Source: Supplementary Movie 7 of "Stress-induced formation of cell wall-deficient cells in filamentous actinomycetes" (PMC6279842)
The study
The authors grow the normally filamentous soil bacterium Kitasatospora viridifaciens in media with high levels of osmolytes such as sucrose, and examine the form, cell wall and growth of the cells found there.

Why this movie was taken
It is one of three time-lapse movies of strain M2, a line isolated from K. viridifaciens after culture in high-sucrose liquid medium (LPB, 0.64 M sucrose). M2 was grown for 48 h in LPB, spun down, resuspended in fresh LPB, diluted and placed in a chamber slide at 30 °C. Single panel, grey-scale transmitted light, with no fluorescent marker; 40x water-immersion objective. Each frame is an average projection of the in-focus planes of a z-stack (1 µm spacing), corrected for changes in light intensity. One frame every 5 min, 141 frames; the printed clock runs from 0 to 700 min. Scale bar 5 µm.

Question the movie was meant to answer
What happens over time to the shape, outline and number of M2 cells in high-sucrose medium?

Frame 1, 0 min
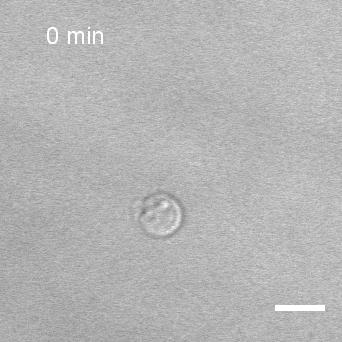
Kitasatospora viridifaciens normally grows as branching hyphae: DivIVA-organised machinery at each tip inserts new peptidoglycan, and the stiff wall holds turgor and keeps the filament a narrow tube. High sucrose lowers the osmotic difference across the membrane, so a cell with little or no wall can survive there without bursting. In other bacteria, wall-deficient L-forms proliferate this way without the FtsZ division machinery: excess membrane synthesis raises surface area relative to volume, and the envelope deforms, blebs, extends tubes or sheds vesicles. The movie asks whether a single M2 cell merely persists in sucrose, swells, rebuilds a hypha, or makes viable progeny.

At the start, one isolated M2 cell is a nearly round sphere about 4.5 µm across, much wider than a typical hypha of about 1 µm, with no tip or branch. That shape fits an envelope set by membrane tension rather than a rigid, polarised wall, though transmitted light cannot show whether some peptidoglycan remains. The cell's contents are uneven, with a bright refractile body and darker patches that could be internal vesicles, inclusions or condensed cytoplasm. Faint small protrusions sit against one flank, possibly early blebs or attached vesicles. The cell looks intact, but a single frame cannot show growth.

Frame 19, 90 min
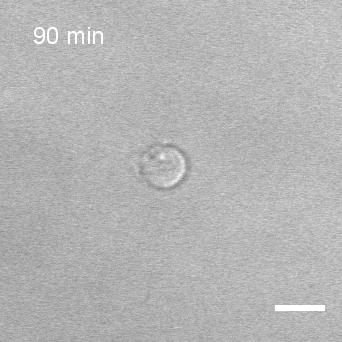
The M2 cell survives its first 90 minutes in fresh sucrose medium without measurable growth or division. It is still a single sphere of about 4.5 to 4.7 µm, with no emerging hypha and no daughter cell. Staying round and unburst fits an envelope under little osmotic stress, but does not show whether the cell is making new membrane or wall. Its repeated dimming and recovery, several times between 10 and 85 min, is most simply changing focus, not lysis and repair.

The small protrusions persist on the same flank, beside the uneven, darker cytoplasm, while the opposite side stays smooth. They are therefore probably attached blebs or vesicles, though they have not clearly enlarged or separated. If excess membrane is accumulating, this flank may be where it first deforms.

The cell moves nearly 5 µm without extending, so it is probably drifting, loosely held. Other bodies pass about 10 µm away, at 20, 35 and 75 min, each in view for a single frame; they are probably drifting cells, not progeny.

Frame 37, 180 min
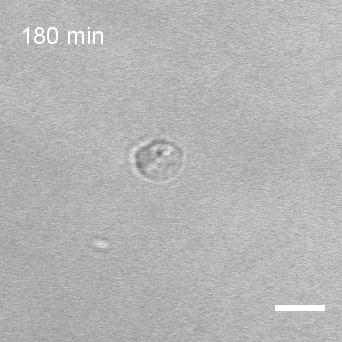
The M2 cell is still undivided after three hours, but its envelope now looks less like a simple sphere. The flank that carried the small protrusions bears a lobe about 1 to 1.5 µm wide, visible beside the main body at 135 min and set off by a notch at 165 min. By 180 min the whole outline is slightly oval, about 4.8 by 4.3 µm. Because focus keeps shifting, lobe enlargement is only tentative, and overall size shows no clear gain.

A lobe staying on one side suggests that the envelope deforms locally, probably where membrane is in excess or residual wall is weakest. It is not a hypha: no narrow tube extends, so there is no sign of polarised tip growth. An attached vesicle, or a slow rotation bringing the lobe into view, would look similar.

The small refractile body about 10 µm away appears only at 180 min, with no separation seen, so it probably drifted in.

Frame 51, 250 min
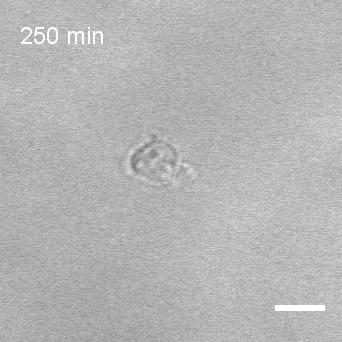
The M2 cell begins to push out its envelope clearly, after smaller irregularities earlier in this interval. A notch and lobe break the outline at 185 min, a tiny bleb stands on an adjoining flank by 195, and at 220 a ruffle of lobes reaches almost 1 µm beyond that flank. A bud then appears on the formerly smooth opposite side at 240 min, and by 250 a lobed cluster there reaches about 2 µm beyond the body, while a small knob stands near the site of the earlier ruffle.

The dark spot and darker cytoplasm keep their places inside the cell, so rotation is unlikely to have brought this cluster into view. The main body stays about 4.5 to 5 µm across, so the cluster probably adds surface, as expected if membrane synthesis outpaces volume growth. Local escape of membrane through a weak spot in residual wall is also possible; the body keeps its contrast, which argues against lysis.

Deformation is thus not confined to one flank: it shows first near the darker cytoplasm, then more strongly opposite it. The lobes remain against the cell, with no separate progeny yet.

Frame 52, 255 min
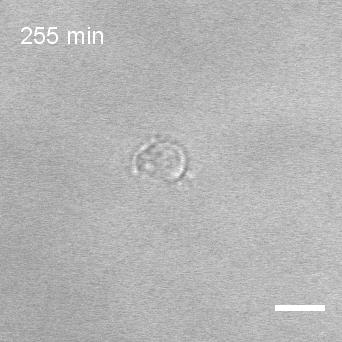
The M2 cell shows a smooth, rounded edge on the flank where the lobed cluster stood, but it has probably not changed shape much in these five minutes. When the rim was equally sharp at 235 and 245 min, this side was already smooth and rounded, and its edge lay within about 0.2 µm of where it is now. The lobes and the rim are therefore best read as structures at different depths of one cell, seen alternately as focus shifts; the reversed rim contrast and the faded dark spot agree.

The cell is now about 5.4 µm long and 4.3 µm wide, slightly longer than the roughly 5 µm at 245 min and the nearly round outline at 125. So it is probably lengthening slowly, at a pace that membrane synthesis could supply, and no sudden redistribution of envelope is needed.

Faint granules outside this flank show that the lobes are still there, at least in part. No separate daughter cell is visible.

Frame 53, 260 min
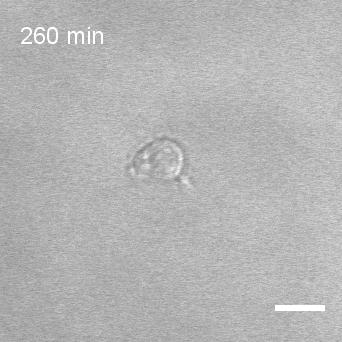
The M2 cell keeps its rounded flank and now carries a short, narrow projection about 1.5 to 2 µm long at the corner where granules lay just outside it at 255 min. The body is dome-shaped, rounded on that flank and tapered toward the opposite end, where a small knob sits, and still about 5.4 by 4.2 µm. The slight elongation therefore persists with the rim sharp in two successive frames, and is probably real.

The projection is probably a membrane tether or a row of small vesicles drawn from the surface, made from membrane the cell already has. Its abrupt appearance argues against hyphal tip growth, though the lobes of 250 min coming back into focus would look similar.

Several refractile spots now show inside, possibly vesicles or inclusions. No daughter cell has separated.

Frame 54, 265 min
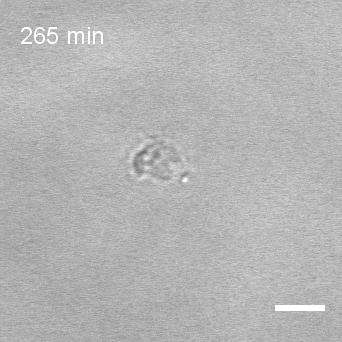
The M2 cell holds its elongated shape, while the narrow projection no longer appears as a strand. A compact refractile granule, about 0.5 µm across, now sits at the same corner. If the projection was a membrane tether, it may have retracted or beaded into a vesicle, since membrane tension favours rounding once the pulling force is lost. The focus has shifted again, however, so the same strand seen at another depth could look like a dot, and release of a vesicle is not shown.

The body is still roughly 5.4 by 4.2 µm, so the cell shows no net growth. The dark spot and the darker crescent of cytoplasm are back at the end away from the bulge, so their fading at 255 min was optical and the cell has kept its internal layout. The bulge has a fainter, uneven edge than that end, possibly because it holds less dense cytoplasm or lies at another depth. The retained internal contrast argues against lysis, and no daughter cell has separated.

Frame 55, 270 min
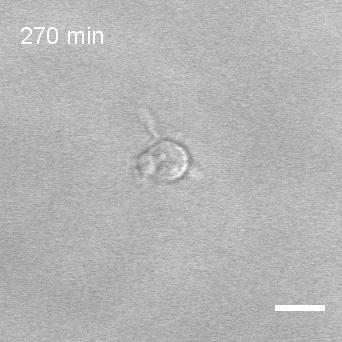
The M2 cell now carries a thin strand about 3 µm long, its most extended projection so far. It rises from the small knob that has stood on this flank since 245 to 250 min, away from the corner that held the granule, so at least two surface sites can carry projections. No strand was visible at 265 min, only the knob. Extension at about 0.6 µm per minute would be faster than typical streptomycete tip growth, and the strand fades outward with no firm tip. A membrane tube or tether drawn from a soft envelope is therefore more likely than a hypha. An existing strand swinging into focus would look similar, since the rim's contrast has reversed again and a knob is how a strand seen end-on would appear.

The body is still about 5.4 by 4.4 µm, so the strand probably uses spare membrane rather than much cell volume. The rounded flank now has a sharp, continuous edge, so its faintness at 265 min was mainly a depth effect. A rounded compartment at the tapered end could be a lobe or an internal vesicle. Blurred material remains at the granule's corner, and no daughter cell is visible.

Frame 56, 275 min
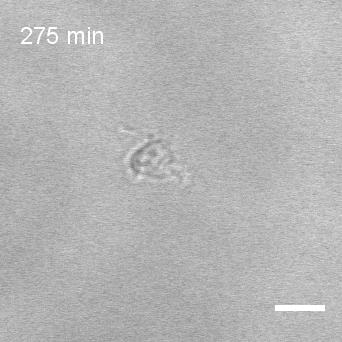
The M2 cell keeps its thin strand, which has swung through roughly 50° from nearly the same base while staying about 3 µm long. The corner lobes on the opposite side did not turn with it, so the strand bent or pivoted at its root rather than being carried round by the cell. That flexibility favours a membrane tube or tether moved by fluid over a hypha held stiff by its wall. The strand also shows no net extension over these five minutes, so the fast growth I inferred at 270 min was probably largely an existing strand coming into view.

At the corner where blurred material remained, a beaded cluster now reaches about 2 µm outward, while the rounded flank has lost its continuous edge. The rim contrast has reversed to the state of 250 min, when a similar cluster stood at this corner, so the cluster has probably persisted throughout and simply lies at a different depth from the sharp rim. No daughter cell has separated.

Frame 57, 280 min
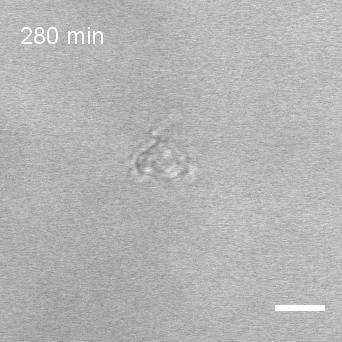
The M2 cell's envelope appears drawn to a point where the strand is rooted. The adjoining flank, convex at 275 min, now runs nearly straight up to that point, making the body roughly triangular. Such tenting is expected where a membrane tube pulls on a soft envelope, and a rigid wall would resist it, though a slight tilt of the cell could look similar.

The strand has probably swung by more than 100° to the other side of its root, which now carries a refractile knob. Its outer part is faint and ends in a blurred patch about 3 µm away, so it shows no clear extension. This repeated swinging further weakens the case for a hypha, although a second strand could be replacing the first in view.

At the opposite corner, the beaded cluster has become a compact lobe against the body, now about 5.5 µm long. The lobes may have been drawn in or merged, or lie at another depth. No daughter cell has clearly separated.

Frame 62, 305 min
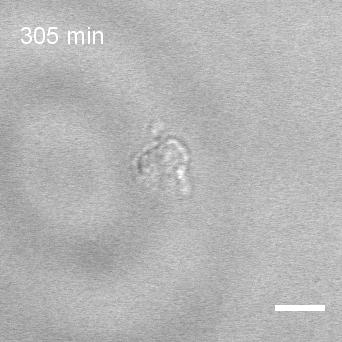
The M2 cell keeps remodelling its surface, and its strand swings widely and at moments looks beaded. The strand reaches about 5 µm at 285 to 290 min, swings upright with a refractile end by 295, shows separate bright spots at 300, and is a knob about 1 µm wide beside the body at 305. Beading is expected when a membrane tube under tension pinches into vesicles, as L-form tubes do in other bacteria. A strand crossing focus at several points, or turned along the line of sight, would look the same, and no vesicle has clearly come free.

At the opposite corner, a chain of refractile lobes now extends about 2 µm beyond the body. It is clear from 300 min, so surface is probably being shed or drawn out at two sites. The body looked rounded at 285 and 295 min but pointed toward the strand's root again at 300, so the tenting I described at 280 depends at least partly on which depth is in focus. Its far edge is now granular, but internal contrast persists, arguing against lysis; the broad surrounding rings come from something out of focus, not released contents.

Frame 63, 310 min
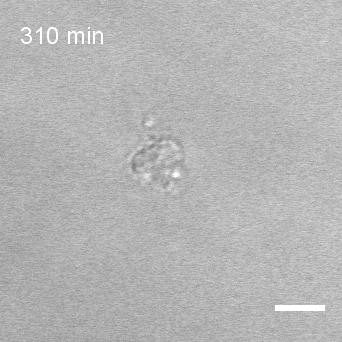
The M2 cell probably still holds its beaded strand: a compact refractile bead about 0.8 µm across now sits roughly 1 µm off the surface, with a fainter granule at the old root. The bead shifted by about the same 0.5 to 0.8 µm as the body, in a similar direction, so an unresolved membrane thread probably links them. A vesicle just pinched off and lingering nearby would look the same, so release remains unproven.

At the opposite corner, the inner lobe stays strongly refractile, while the outer one is fainter and has swung under the body, as a flexibly attached lobe could. Another refractile spot has appeared along that granular edge, so surface remodelling may involve more than two sites, although a focus change could reveal an existing lobe.

The body remains about 5.3 by 4.5 µm with internal contrast, so it shows neither net growth nor evident lysis. The surrounding rings have vanished without affecting it, supporting a passing object.

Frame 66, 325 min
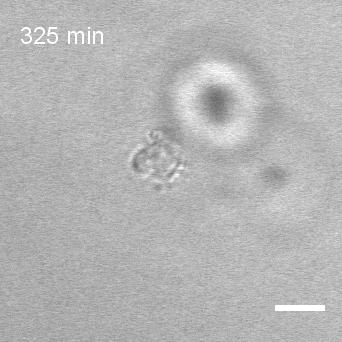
The M2 cell still holds its strand, which seems to fold and re-extend rather than break up. Only a small root remains visible at 315 min. By 320 a continuous strand about 2 µm long, with a widened end, leaves the same site, and by 325 it is a looped knob about 1.3 µm wide against the surface. The bead I suspected of pinching off was therefore probably the strand's swollen end, and my beading interpretation at 305 min is weakened. A flexible membrane tube coiling or changing depth fits best.

At the opposite corner, the envelope shows a smooth, rounded edge with a small outside lobe at 320 min, then several short refractile ridges at 325. These could be folds or flattened lobes of excess membrane, though focus contributes.

The body remains about 5.3 by 4.4 µm, without net growth, lysis or separated progeny. The large, out-of-focus ringed object beside it is probably another drifting cell or particle, since a refractile body had entered the field by 320 min.

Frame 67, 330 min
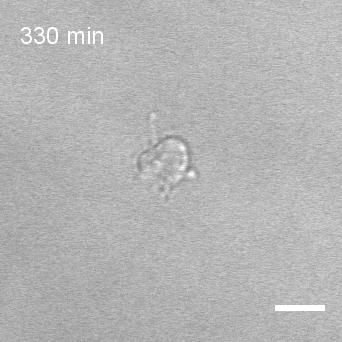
The M2 cell's strand uncoils again: the knob at its root is now a thin, straight thread about 2.7 µm long, ending in a bead about 0.7 µm wide. This supports one flexible, attached membrane tube with a swollen end. It has been longer before, so this is re-extension or reorientation, not growth, and the bead is not shed.

The envelope again looks two-lobed, with a large dome about 3.5 µm across and a smaller lobe at the tapered end. The same outline showed at 285 and 320 min, whenever the rim was sharp, so it is a lasting fold of the cell rather than a new event. A shallow notch lies between the lobes, close to the strand's root. A soft envelope with spare membrane could fold this way; the notch could also be a weak constriction, but it has not visibly deepened, and no septum or separation is visible.

The dome's smooth edge suggests that the ridges at 325 min were mainly a depth effect or transient folds. A strongly refractile lobe about 1 µm wide sits at the dome's corner, while a short beaded cluster hangs from another site, so at least three sites carry projections. The cell remains about 5.3 µm across without lysis; the ringed object's departure confirms that it was drifting.

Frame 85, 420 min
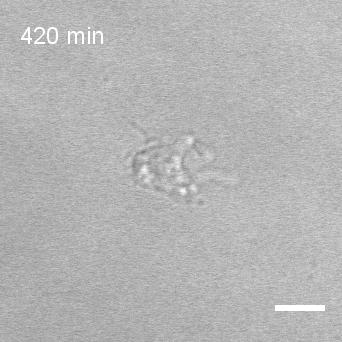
The M2 cell now converts its dome into several large lobes, its strongest shape change so far. The dome is still smooth at 345 min, but a beaded cluster reaches roughly 2.5 µm from its corner by 360. By 390 the dome's far side carries a refractile lobe, and by 405 this lobe, about 2.5 µm long, is joined by a narrow neck, while elongated lobes extend about 3 µm from the opposite corner. The flank between them is concave at 420, with fainter lobes and thin tubes.

The whole envelope now spans roughly 10 µm, so I think surface is being added as well as redistributed, as excess membrane synthesis would predict. The wide lobes probably contain cytoplasm, unlike the thin strand, which keeps its root. Their fading at 420 could mean another depth or partial emptying, but the main body's refractile contents argue against complete lysis.

The notch at 330 min did not deepen into a division furrow, and no lobe has clearly separated.

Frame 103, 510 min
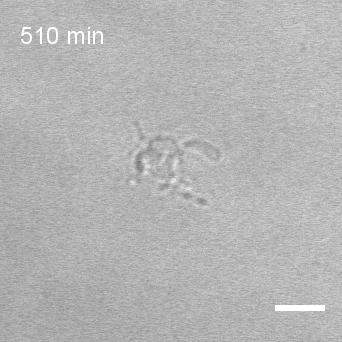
The M2 cell extends one lobe into a sausage-shaped tube while another projection breaks into beads. The lobe on its narrow neck bends like a hook at 430 to 435 min, then lengthens from about 2.5 µm at 445 to 450 to about 4 µm by 510, staying roughly 1 µm wide and becoming curved. Meanwhile the body is rounded again, about 4.4 µm across. Gain in surface without swelling fits continued membrane synthesis, although cytoplasm and membrane may also be flowing out of the former dome. The lobe's width resembles a hypha's, so residual wall cannot be excluded, but its bending suggests a soft envelope.

From the opposite corner, a straight tube about 2.4 µm long at 435 to 450 min becomes a row of beads by 495, still aligned at 510. This pearling is typical of a soft tube under tension and argues against a rigid wall there. The beads could become vesicles, but none has drifted away.

Beside that tube's base, a strongly refractile body about 1 µm across stands out between 440 and 490 min, probably a rounded lobe or vesicle still held at the surface. The lobes' sharp return shows that their fading at 420 min was mainly optical. The older thin strand persists.

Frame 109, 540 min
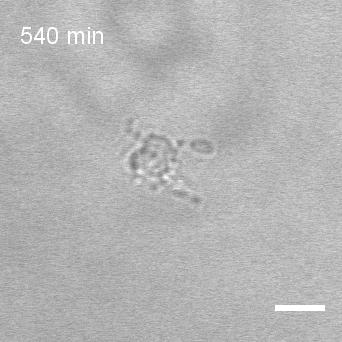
The M2 cell's long lobe stops lengthening and divides into beads, as the thinner tube did earlier. The curved tube, about 4 µm long at 510 min, shows a separate bead at its base by 515 to 520. By 540 it is a bead about 0.6 µm wide and an oval body about 2.5 by 1.3 µm, wider than the former tube. The whole row still spans nearly 4 µm, so membrane and cytoplasm have probably moved outward into the oval, leaving narrow necks. Rounding within minutes suits a soft tube minimising its surface and weakens the hypha-with-wall reading I left open at 510 min.

The oval holds its place in line with the bead, so an unresolved thread probably still tethers it. It is the best candidate so far for a daughter cell, but separation is not shown.

The older strand now also looks beaded, while the opposite bead row stays aligned. The main body remains about 4.5 µm across with structured contents, so this remodelling proceeds without lysis.

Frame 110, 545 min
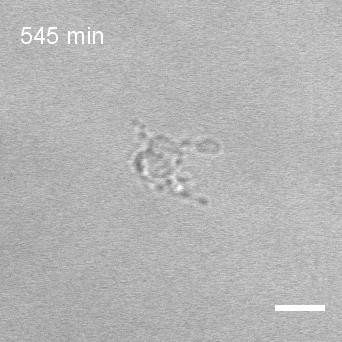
The M2 cell moves as one unit with its beaded projections, which strengthens the case that the candidate daughter is still tethered. The main body, the oval, the small bead at its base and the older strand all shift by about 0.5 to 0.6 µm in nearly the same direction, and the gap between bead and oval barely changes. A free vesicle would be expected to wander independently, although shared fluid flow could carry both together for five minutes.

The oval remains about 2.3 by 1.5 µm and has neither rounded up nor lengthened further, so the quick redistribution into it has probably paused. Its paler interior follows a focus change and does not show emptying.

The older strand now resolves into about three beads, supporting pearling there too. Along the flank between the oval and the opposite bead row, granules and a small lobe are clearer, perhaps new blebs or existing ones at another depth. That row's end bead sits slightly farther out, but has not clearly detached.

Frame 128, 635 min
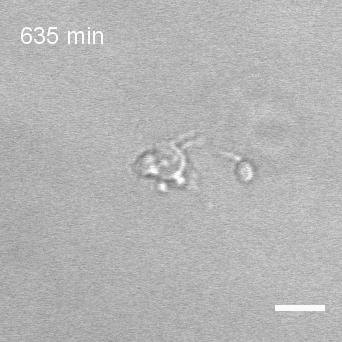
The M2 cell draws out the stalk of its oval lobe, the strongest candidate for a daughter cell so far, and the lobe swings more freely. The stalk becomes a row of two or three beads by 580 to 590 min, with the whole chain spanning about 5 µm at 605 and roughly 7 µm by 620. At 610 the oval has swung to one side on a continuous thread, and at 630 it sits at the stalk's end. By 635 it lies more than 8 µm from the main body, centre to centre, turned on its axis and trailing a thread about 2 µm long.

A thin tube on the main body points toward the oval across a gap of about 2 µm, but this does not show release. The stalk was also lost from view around an isolated-looking oval at 575 min, and was back at 580, so a thread at another depth probably bridges the gap. A thinning membrane neck with no visible septum fits a soft envelope, and fluid drag could supply the pull without division machinery.

The oval, about 2.3 by 1.7 µm, keeps a refractile interior, so it probably took cytoplasm with it; whether it carries a chromosome and can grow is unknown. The strongly refractile body at the opposite corner is clear again from 595. The main body keeps its structured contents, arguing against lysis.

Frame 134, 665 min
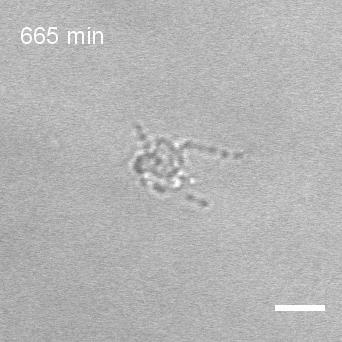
The M2 cell still holds its oval lobe on a long, beaded stalk. By 640 min the stalk crosses the gap seen at 635, and at 650 and 655 it runs from the body to the oval, about 9 µm away centre to centre. The oval moves a long way on this tether: at 645 min a round body, probably the oval, hangs only about 5 to 6 µm from the main body, and between 650 and 655 it swings from one side of the stalk's end to the other. That flexibility fits a membrane tube rather than a stiff walled hypha.

The stalk carries about five beads, roughly 1.2 to 1.3 µm apart, at 640, 655 and 665 min, an even spacing expected when a soft tube pearls under tension. At 660 min a gap of roughly 1.5 µm separates stalk and oval, and by 665 the stalk, nearly 6 µm long, ends in a bead with no oval visible. The tether may have broken, but the oval was also nearly lost at 640 min and then returned, so release remains unproven.

Two other beaded projections, each about 2 µm long, largely keep their places, so pearling occurs at several sites. The main body, still about 4.5 to 5 µm across, keeps its structured contents without evident lysis.

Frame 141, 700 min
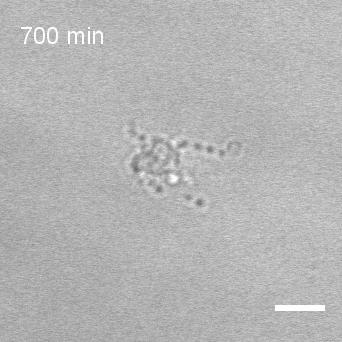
The M2 cell keeps its oval lobe to the end of the movie, on a stalk that remains a row of beads without breaking up. A rounded body lies near the stalk's end again from 670 min, swings and shifts depth, and at 700 sits directly on the last bead, so the release I considered at 660 to 665 min is not supported. It now looks like a thin-rimmed ring about 1.4 µm across, smaller and paler than the former oval. It may have lost contents or membrane, but a different depth or end-on view could explain this.

The stalk's beads, already present at 665 min, are still spaced about 1.2 to 1.4 µm apart at 690 and 700, with four clear ones at the end. Pearling has therefore neither coarsened nor led to scission in this half hour; the narrow necks between beads seem to hold. The stalk's shorter reach, about 4 to 4.5 µm, may reflect bending or retraction.

The main body, about 4.5 µm across, remains structured without evident lysis, with the strongly refractile body still against one flank. Over 700 minutes, one sphere has become a body with several beaded projections, possible precursors of progeny, but no independent, viable daughter is shown.

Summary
Hyphae of *K. viridifaciens* are held in shape by a stiff wall that grows at the tip. In 0.64 M sucrose a cell with little wall can survive, and its shape then depends mainly on the balance between membrane area and volume. The M2 cell began as a sphere about 4.5 µm across and kept that outline for about two hours. A lobe and notch appeared on one flank at 135 to 185 min, a ruffle at 220, and a bud and lobed cluster on the opposite side at 240 to 250. The body lengthened gradually, to about 5 µm by 245 min and 5.4 µm by 255, and from 260 to 270 min carried thin, flexible strands that swung, folded and re-extended. At 360 to 420 min it pushed out large lobes. One became a curved tube about 4 µm long by 510 min, then rounded into an oval on a beaded stalk by 540. The stalk stretched from 605 to 655 min, was an even row of beads by 640, and still held a rounded body at 700. The main body remained about 4.5 µm across without evident lysis. Excess membrane production probably drove this, but redistribution of existing envelope must also contribute.

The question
The movie answers the question partly. For shape and outline the answer is clear: one smooth sphere (0 min) becomes an elongated, budding cell (260, 305 min), then a body with a tube and bead row (510 min) and several beaded projections (700 min). No hypha forms. This resembles the blebbing and tubulation by which L-forms of other bacteria proliferate without FtsZ (PMC4244569), but wall loss is not shown without a wall marker.

For number the answer is incomplete. Many vesicle-like bodies form, but none is shown to be free, and the oval that looked isolated at 575, 635 and 660 min was back on its stalk, or at its end, later each time. No progeny is seen to grow or divide here, so viable multiplication remains unproven for this cell. In the two companion movies of M2, clusters of many rounded bodies form by 700 min, so the strain can multiply bodies faster than this tubulating cell does.

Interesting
1. The cell waits: a lobe is visible only from 135 min, and strong deformation only from 220 to 250. It might be adapting to fresh medium, accumulating membrane or weakening residual wall. The delay is clear in this cell, its cause unknown; in a companion movie one cell proliferates from the first hours while its neighbour stays a single round cell for 700 min, so timing varies widely. Test: time many cells with membrane and wall-precursor dyes, with or without inhibition of fatty-acid synthesis.

2. Smooth tubes become bead rows. The tube opposite the oval is smooth until 485 min and beaded by 495, and the stalk's beads stay about 1.2 to 1.4 µm apart from 640 to 700 min without visible scission. This suggests tension-driven pearling without septa, with necks that hold for an hour; I am fairly confident of the beading, less of the mechanism. Which beads inherit DNA would decide which could be progeny. Test: label membrane and DNA, compare an *ftsZ* mutant, and follow separated beads.

3. Projections persist at the same few sites (the older strand's root, marked by a knob from 245 min; the oval's stalk; the opposite bead row with its refractile body) while the body barely changes size. Gaps in residual wall or local membrane domains could fix these sites. I am moderately sure of the persistence, unsure of the cause. Test: three-dimensional imaging with fluorescent D-amino acids, DivIVA and lipid markers.

